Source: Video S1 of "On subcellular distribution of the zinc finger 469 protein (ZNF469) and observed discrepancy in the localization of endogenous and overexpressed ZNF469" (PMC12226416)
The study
The authors ask where the large human protein ZNF469, linked to Brittle Cornea Syndrome, is found inside cultured cells. They use antibodies against the cells' own protein and plasmids that overexpress it with or without a fluorescent tag.

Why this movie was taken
To follow the overexpressed protein in living cells. HEK293 cells stably express full-length ZNF469 with the green fluorescent protein AcGFP at its C-terminus, so green shows where the tagged protein is. There is no separate marker for DNA, membrane or microtubules. Imaging was widefield with a 20x objective, at 37 °C and 5% CO2, overnight, with one image every 15 min according to the methods. Single green panel with black side bars; no clock or scale bar is visible in the frames supplied, and playback may repeat frames.

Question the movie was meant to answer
Where is the tagged protein in a living cell, and does its distribution change over time, including if the cell divides?

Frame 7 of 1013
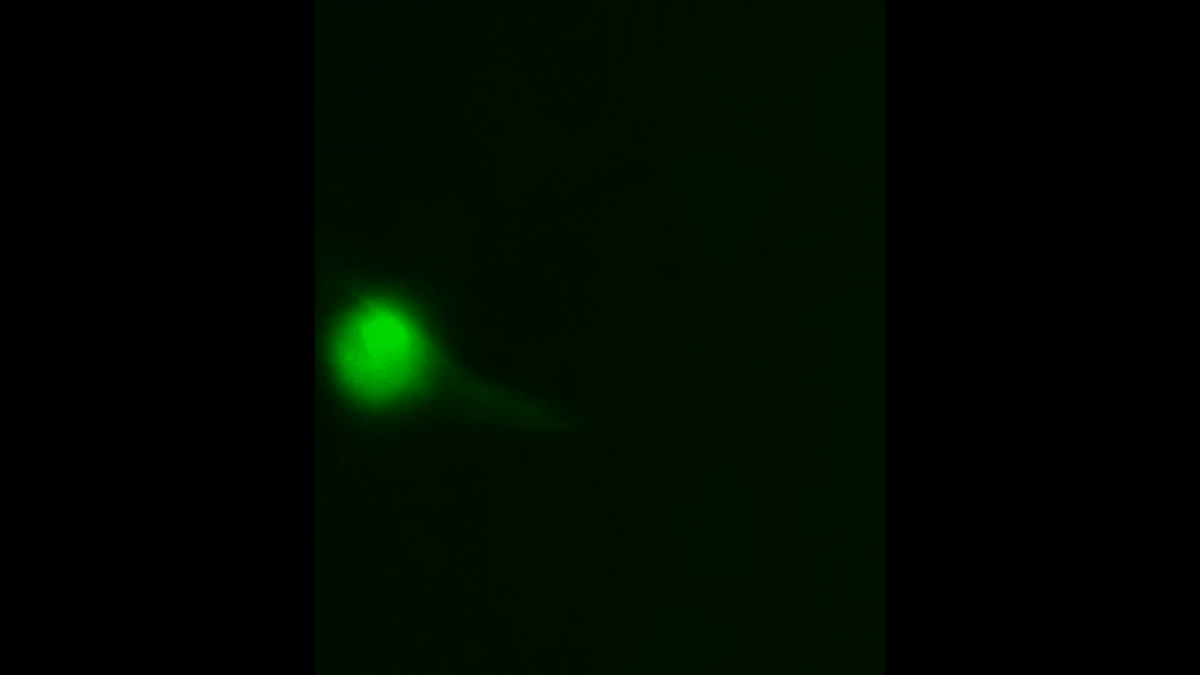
The system is a human HEK293 cell making full-length ZNF469 with AcGFP on its C-terminus, so the signal reports where the fusion protein, or any fragment that keeps the tag, sits. ZNF469 is a very large protein with C2H2 zinc fingers, a motif that often binds DNA; its loss causes Brittle Cornea Syndrome, and it is thought to influence collagen and matrix genes, though its molecular job is poorly defined. At over 400 kDa, the intact fusion should be too big to diffuse through nuclear pores and would need active import. Mitosis removes that barrier when the nuclear envelope breaks down, so a division would test whether the protein disperses, binds chromosomes or joins other structures.

One strongly expressing cell is visible now; any neighbours are too dim to see. Its compact, rounded body holds most of the protein, and a long tapering process carries a faint signal, so some tagged protein reaches the peripheral cytoplasm. The process suggests the cell is still anchored, probably in interphase, although a cell rounding up for mitosis can also keep such an extension. The protein is brightest in an off-centre zone of the body. That could be a ZNF469-rich nucleus or a perinuclear pool, but widefield light also sums through the thickest part of the cell, and without a DNA marker I can't tell which.

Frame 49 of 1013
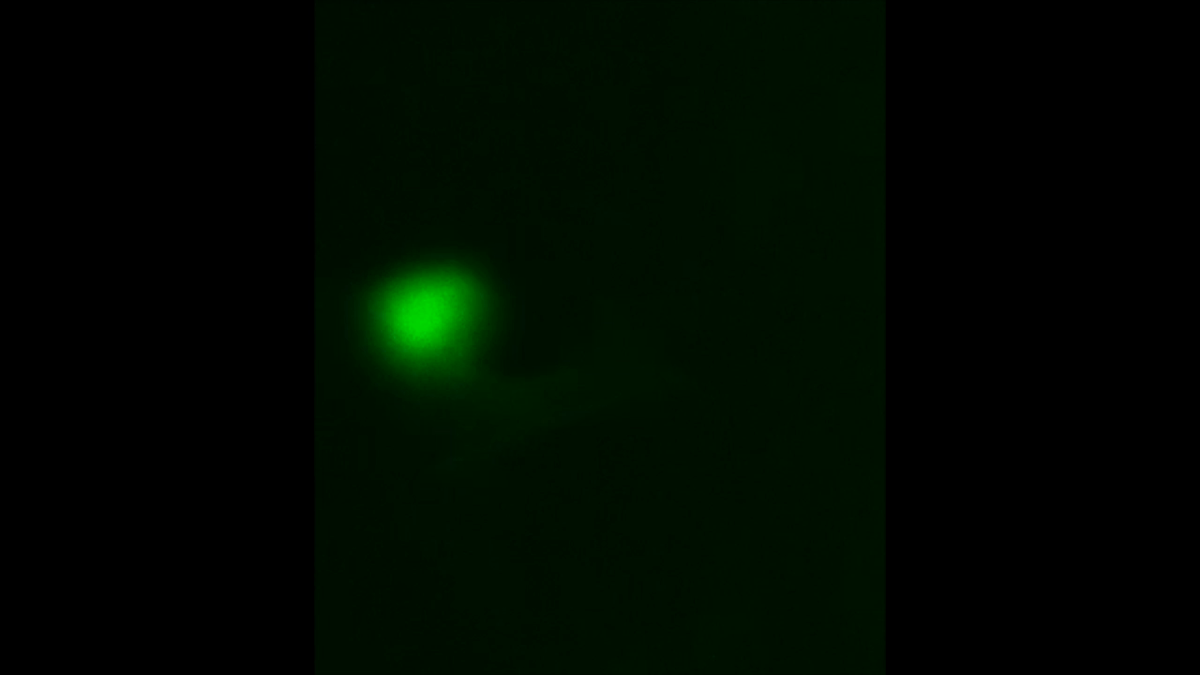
The cell is remodelling its attachment to the dish while keeping most of its tagged ZNF469 in the body. Its single process first lengthens and thins, then by the last image gives way to a broad, faint, fan-like sheet with more than one tip. The body has also shifted toward that side. This looks like a leading process widening into a lamella, probably through actin-driven protrusion and new adhesions, with contractile forces pulling the body along. It favours interphase over mitotic rounding, and no division has occurred.

The sheet's weak signal shows that some tagged protein reaches the spread cytoplasm, though its thinness alone would make it dim. The brightest zone now lies nearer the middle of the body, but the body also looks more blurred, so a focus change or cell rotation could explain this as well as protein redistribution. Whether that zone is the nucleus remains unresolved.

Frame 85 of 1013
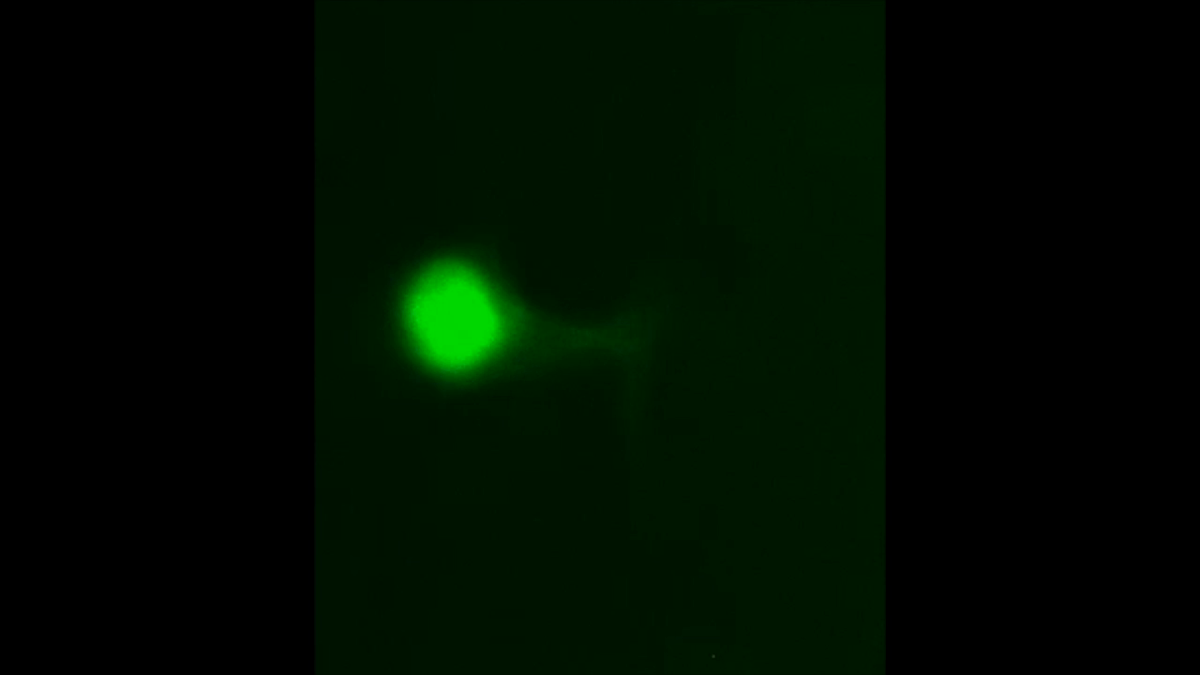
The cell is shifting from a broad, two-sided attachment to a single polarised process. The sheet stays wide at first, with one arm under the body and another reaching away. The near arm then withdraws, leaving a tapered neck running from the body to a faint, forked tip. Adhesions under the lost arm have probably released, letting actomyosin pull it in while the far tip keeps its grip and spreads. The sheet could have belonged to a dim neighbour, but its now smooth continuity with the body favours one cell.

The body becomes rounder and probably thicker, as weakly attached cells do; this could precede mitosis, but nothing shows chromosome condensation or division. Tagged ZNF469 briefly resolves into a brighter patch beside the sheet's origin, then the body looks almost uniformly bright. Since background rises too and the body nears saturation, this is not evidence of new synthesis or redistribution, and nuclear location stays unresolved.

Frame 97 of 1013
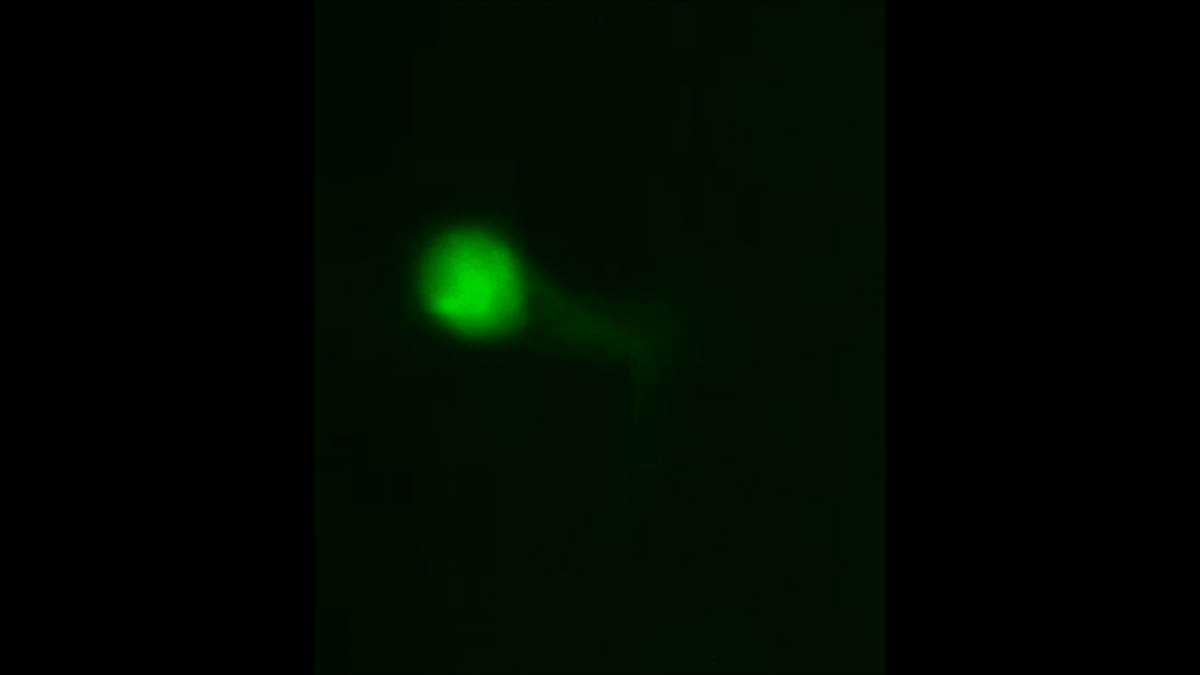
The cell keeps its far foothold while its rounded body swings about it. The body first edges away from the tip, with little change in the neck, then moves back and sideways as the bent neck becomes a straighter, slanting process. The branch beyond the bend stays in nearly the same place, so adhesions there are probably holding while the body's own grip is weak. Cortical tension and actomyosin pulling along the process could drive the swing, though medium flow could also push a loosely attached body.

The lower overall brightness exposes uneven tagged ZNF469: a brighter central zone reaches a compact patch at the body's margin, away from the process. The earlier uniform look was therefore at least partly saturation. The patch could be a cytoplasmic accumulation or a thicker region, and its place relative to the nucleus is unknown. Background falls too, so the dimming does not show protein loss. No chromosome-shaped signal or cleavage furrow is visible.

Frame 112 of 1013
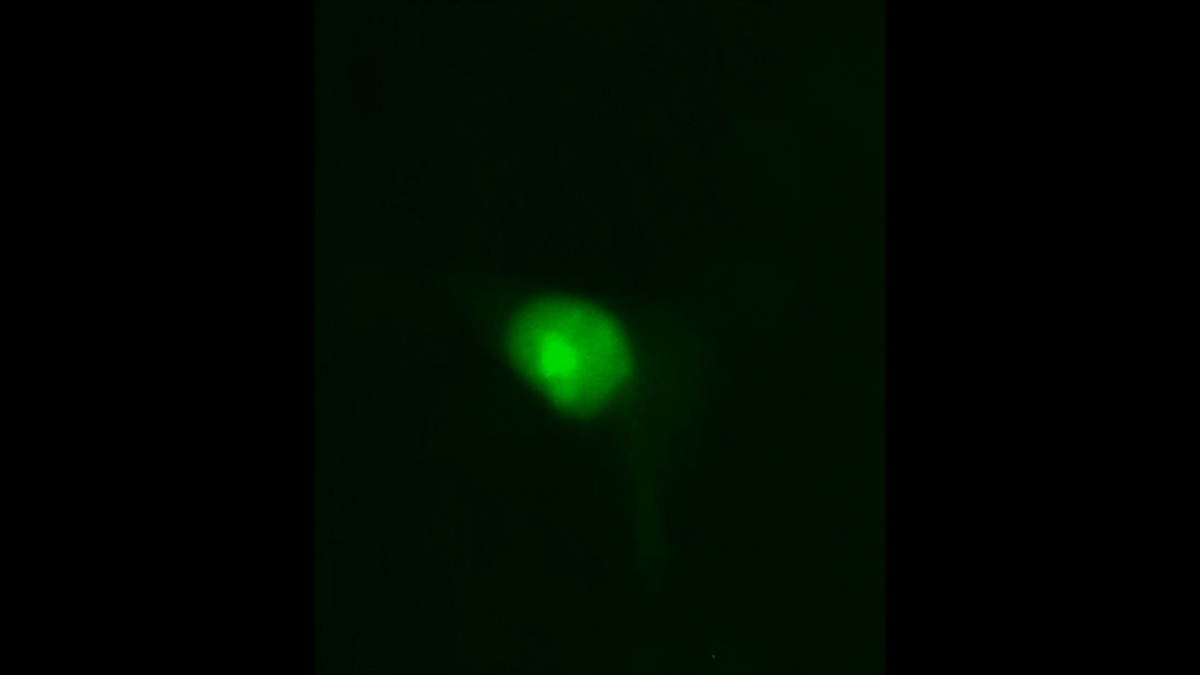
The cell is moving its body toward the anchored branch, consistent with migration along an established foothold. After a still spell, the body elongates along the process, then ends up beside the old bend, so the neck between them is taken up while the distal branch stays extended and reaches slightly farther. Actomyosin probably pulls the body forward against adhesions in that branch. This directed advance makes passive drift less likely, and with no furrow or paired bodies, there is no sign of division.

A faint veil now flanks the body, with a trailing wisp behind it and thin cytoplasm ahead. The bright "body" of my earlier notes may therefore be largely the nucleus with surrounding thick cytoplasm, rather than the whole cell; its sharper outline fits, but better focus or flattening could also explain it. Tagged ZNF469 first forms an elongated bright zone, then a compact off-centre patch. This could be a real accumulation or a thicker region seen from another angle as the body turns; without a DNA marker, I can't place it inside the nucleus.

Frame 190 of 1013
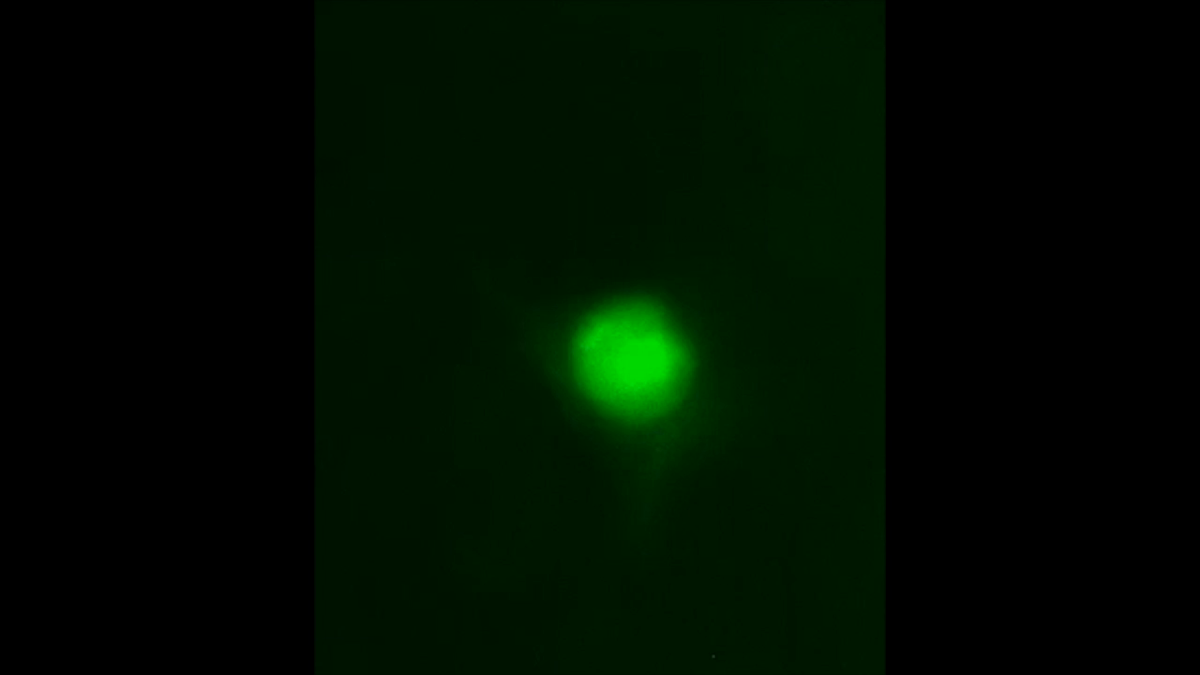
The cell carries its body slowly and fairly steadily sideways, a little in each recorded step, until it lies almost directly above the anchored process. A faint tail still reaches back from the opposite side, so the cell is probably held between two adhesion sites while actomyosin shifts its thick centre between them. The body broadens into a smooth oval, then becomes compact and round again, but it stays single with no furrow.

The bright patch of tagged ZNF469 persists through the changes in overall brightness, which favours a real local accumulation or a thick structure over a momentary glare effect. It stays on the tail side for most of the interval, then over the last two recorded steps swings about 140° round the body, past the side facing the foothold, to the side away from the tail. The two processes do not turn with it, so the bright body is probably rotating inside the cell, as a nucleus can, although a perinuclear pool sliding around it is not excluded. The smooth oval within much dimmer cytoplasm strengthens the nuclear reading, although the patch itself could lie in the nucleus or in cytoplasm above or below it. The final brightening comes with higher background and some blur, so it does not show new protein.

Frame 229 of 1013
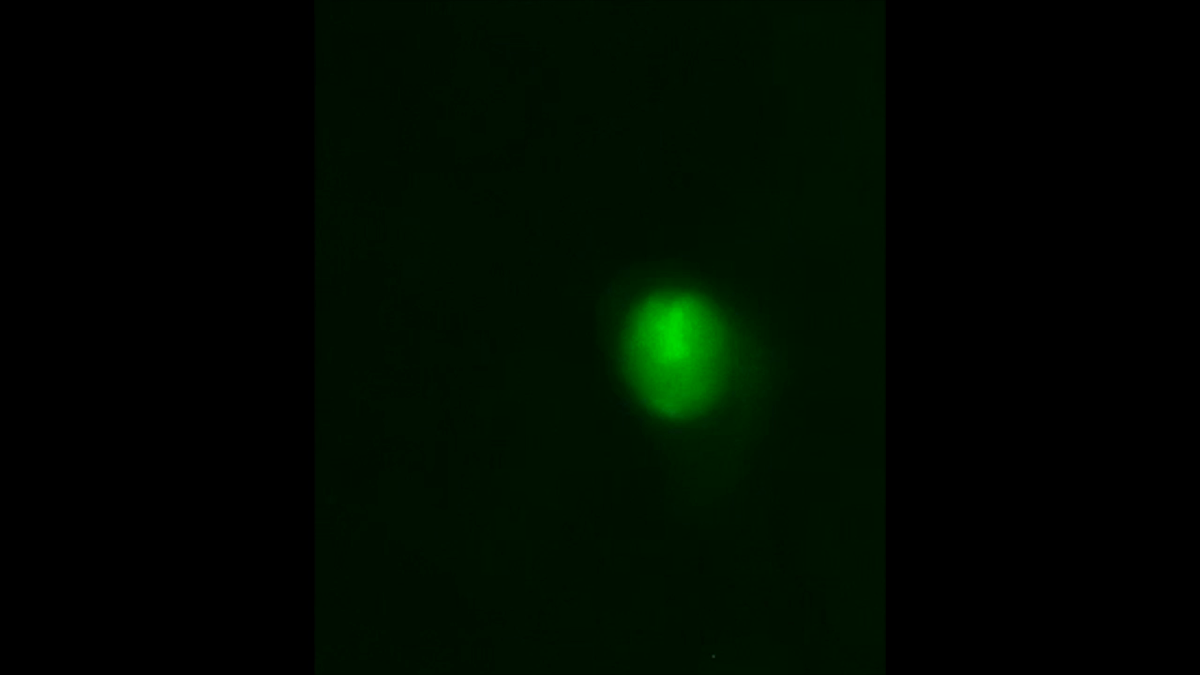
The cell now appears to draw in its trailing side and spread around the opposite foothold. The rear tail shrinks to a close, rounded rim of faint cytoplasm, while the narrow lower process becomes a broad, dim skirt, as expected if rear adhesions release and a lamella widens. Overall dimming could hide a remaining thin tail. The bright body later shifts away from the old tail and becomes a narrower, upright oval, through rotation or squeezing.

Its crisp, smooth edge within much fainter cytoplasm on nearly all sides further favours a nucleus rich in tagged ZNF469. With less glare, the patch resolves into a short bar, which keeps travelling the same way round, by about another 100° in two recorded steps, and reaches the body's upper margin beside a slight notch. The skirt does not follow it, which fits continued nuclear rotation. A nuclear fold, a local accumulation or overlying perinuclear cytoplasm could produce the bar. A bar could also suggest a metaphase plate, but it is off-centre, the surrounding oval stays well defined and no separation follows, so interphase remains likelier. The dimming includes the background and does not show protein loss.

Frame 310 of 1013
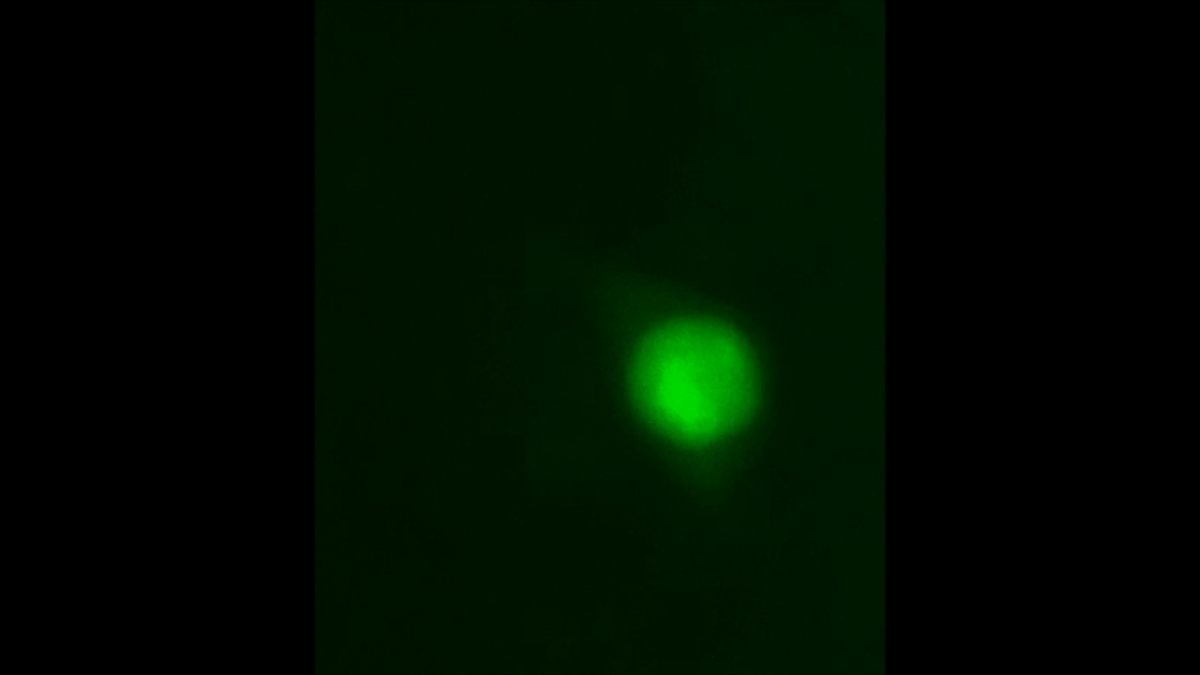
The bright oval keeps turning within an anchored cell. Its ZNF469-rich patch travels steadily from the upper margin, along the side away from the lower foothold's outer edge, to the lower margin, at roughly 30° per recorded step (about 15 min). A fainter marginal spot seems to turn the same way on the opposite side, while the cytoplasmic skirt keeps pointing to its foothold. Coordinated turning fits nuclear rotation better than a pool drifting around a still nucleus; in other cells, dynein pulling along microtubules can rotate nuclei. The patch also changes from a bar to a broad zone, so tilt or reshaping contributes, and overlying cytoplasm carried along remains possible.

Late on, the oval rounds and shifts toward the foothold, while a tapered tail appears on the rear side. That side carried only a short nub in the preceding image, at the same background level, so the cell has probably re-extended a process there rather than merely uncovering an old one, although a very thin surviving strand could have guided it. Background rose midway, so brightening does not show new protein. With one intact oval and no furrow, the cell still looks interphase.

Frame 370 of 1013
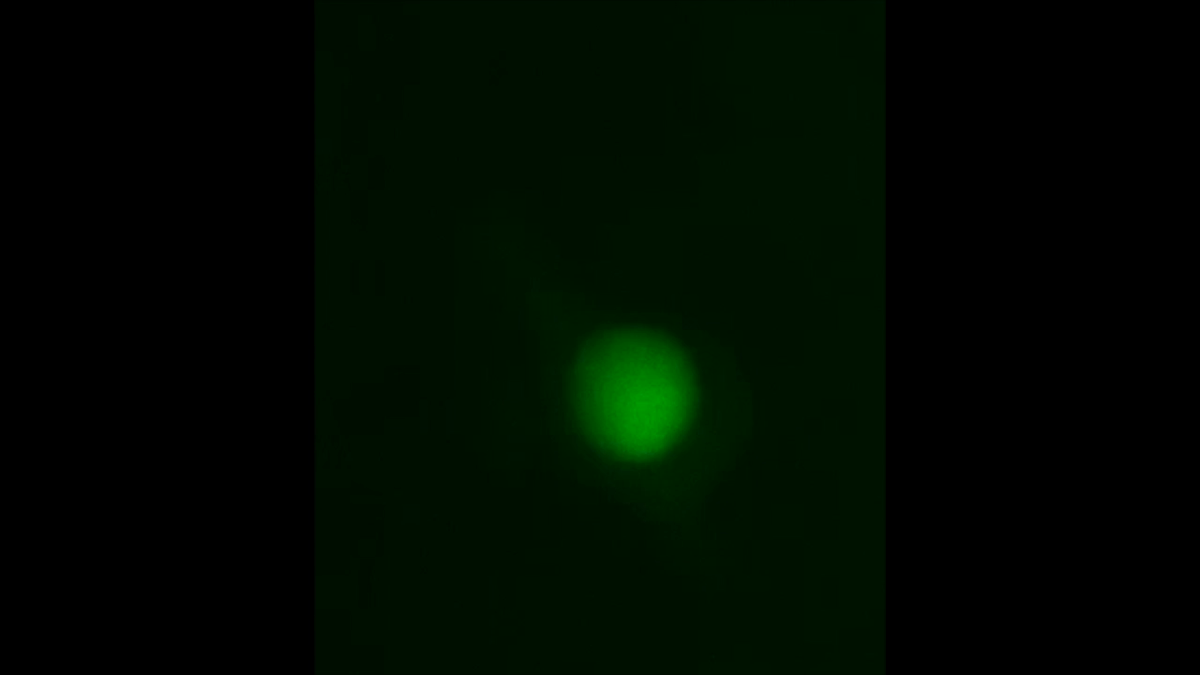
The bright oval keeps turning while it moves inside the cell, which strengthens the reading that it is a nucleus rich in tagged ZNF469. Its patch continues the same way round, from the lower margin on the tail side, to the bottom, then to the side away from the tail. The oval first edges slightly toward the lower foothold, then reverses and shifts toward the tail side. A faint apron of cytoplasm remains where it had been, so the thick centre is moving relative to cytoplasm that stays spread. Microtubule motors or actomyosin pulling on the nucleus could do both, though a turning whole cell body is not excluded.

The thin tail reaches farther out and the lower skirt persists, so both ends still seem anchored. The patch changes from a compact spot to an oblique band, then a diffuse zone, probably through tilt and a softer final focus rather than dispersal. The outline stays single, with no furrow or sign of mitosis.

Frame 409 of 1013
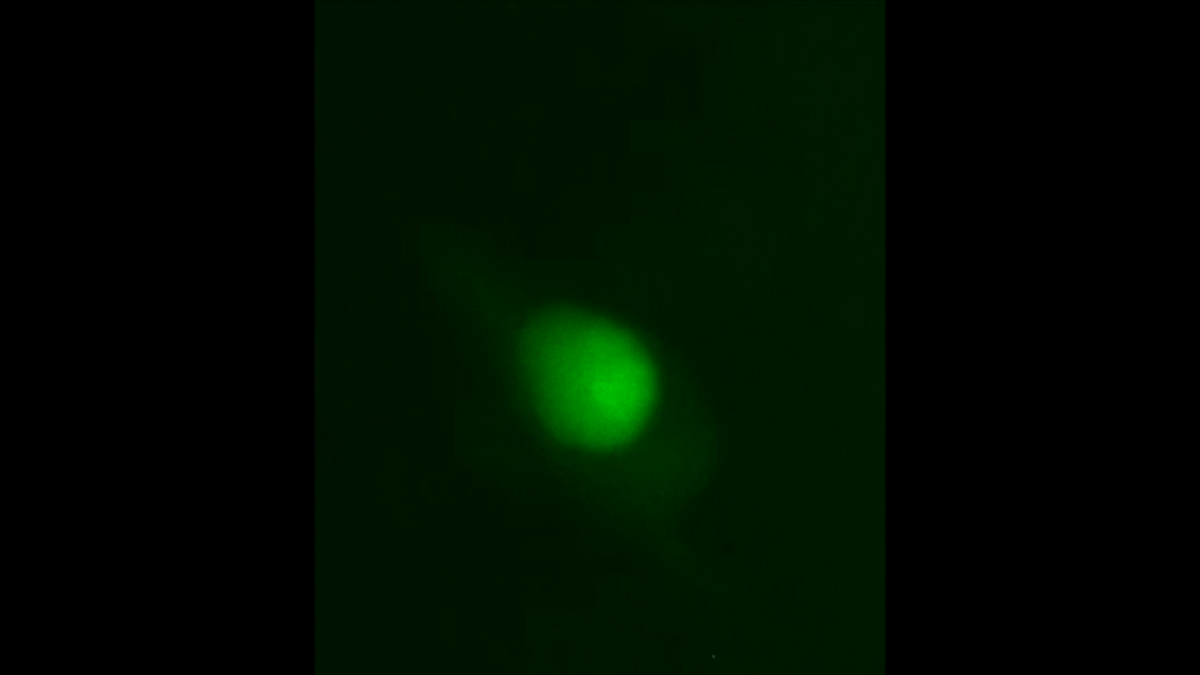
The cell is moving its whole thick centre toward the tail, and the presumed nucleus is being reshaped as it goes. The body advances by a similar amount in both recorded steps, while its round profile becomes lopsided, with a flatter leading-to-trailing flank and a blunt taper toward the tail. The rim of cytoplasm on the far side follows at about the same distance. Most of this shift is therefore body translocation, so it gives less support to independent nuclear movement than I inferred last time. The tail now leaves at a shallower angle and reaches a new position, while the short skirt opposite sends out a long, thin process. Protrusion at both ends, with tension between them through actomyosin or nucleus-cytoskeleton links, could stretch the nucleus along this axis.

Tagged ZNF469 first forms a band along the flattened side away from the tail, then a compact patch there, about 30° farther round in the earlier turning direction. Rotation therefore seems to continue at a slower pace, though deformation could contribute. The final brightening includes the background, and no furrow or chromosome separation is visible.

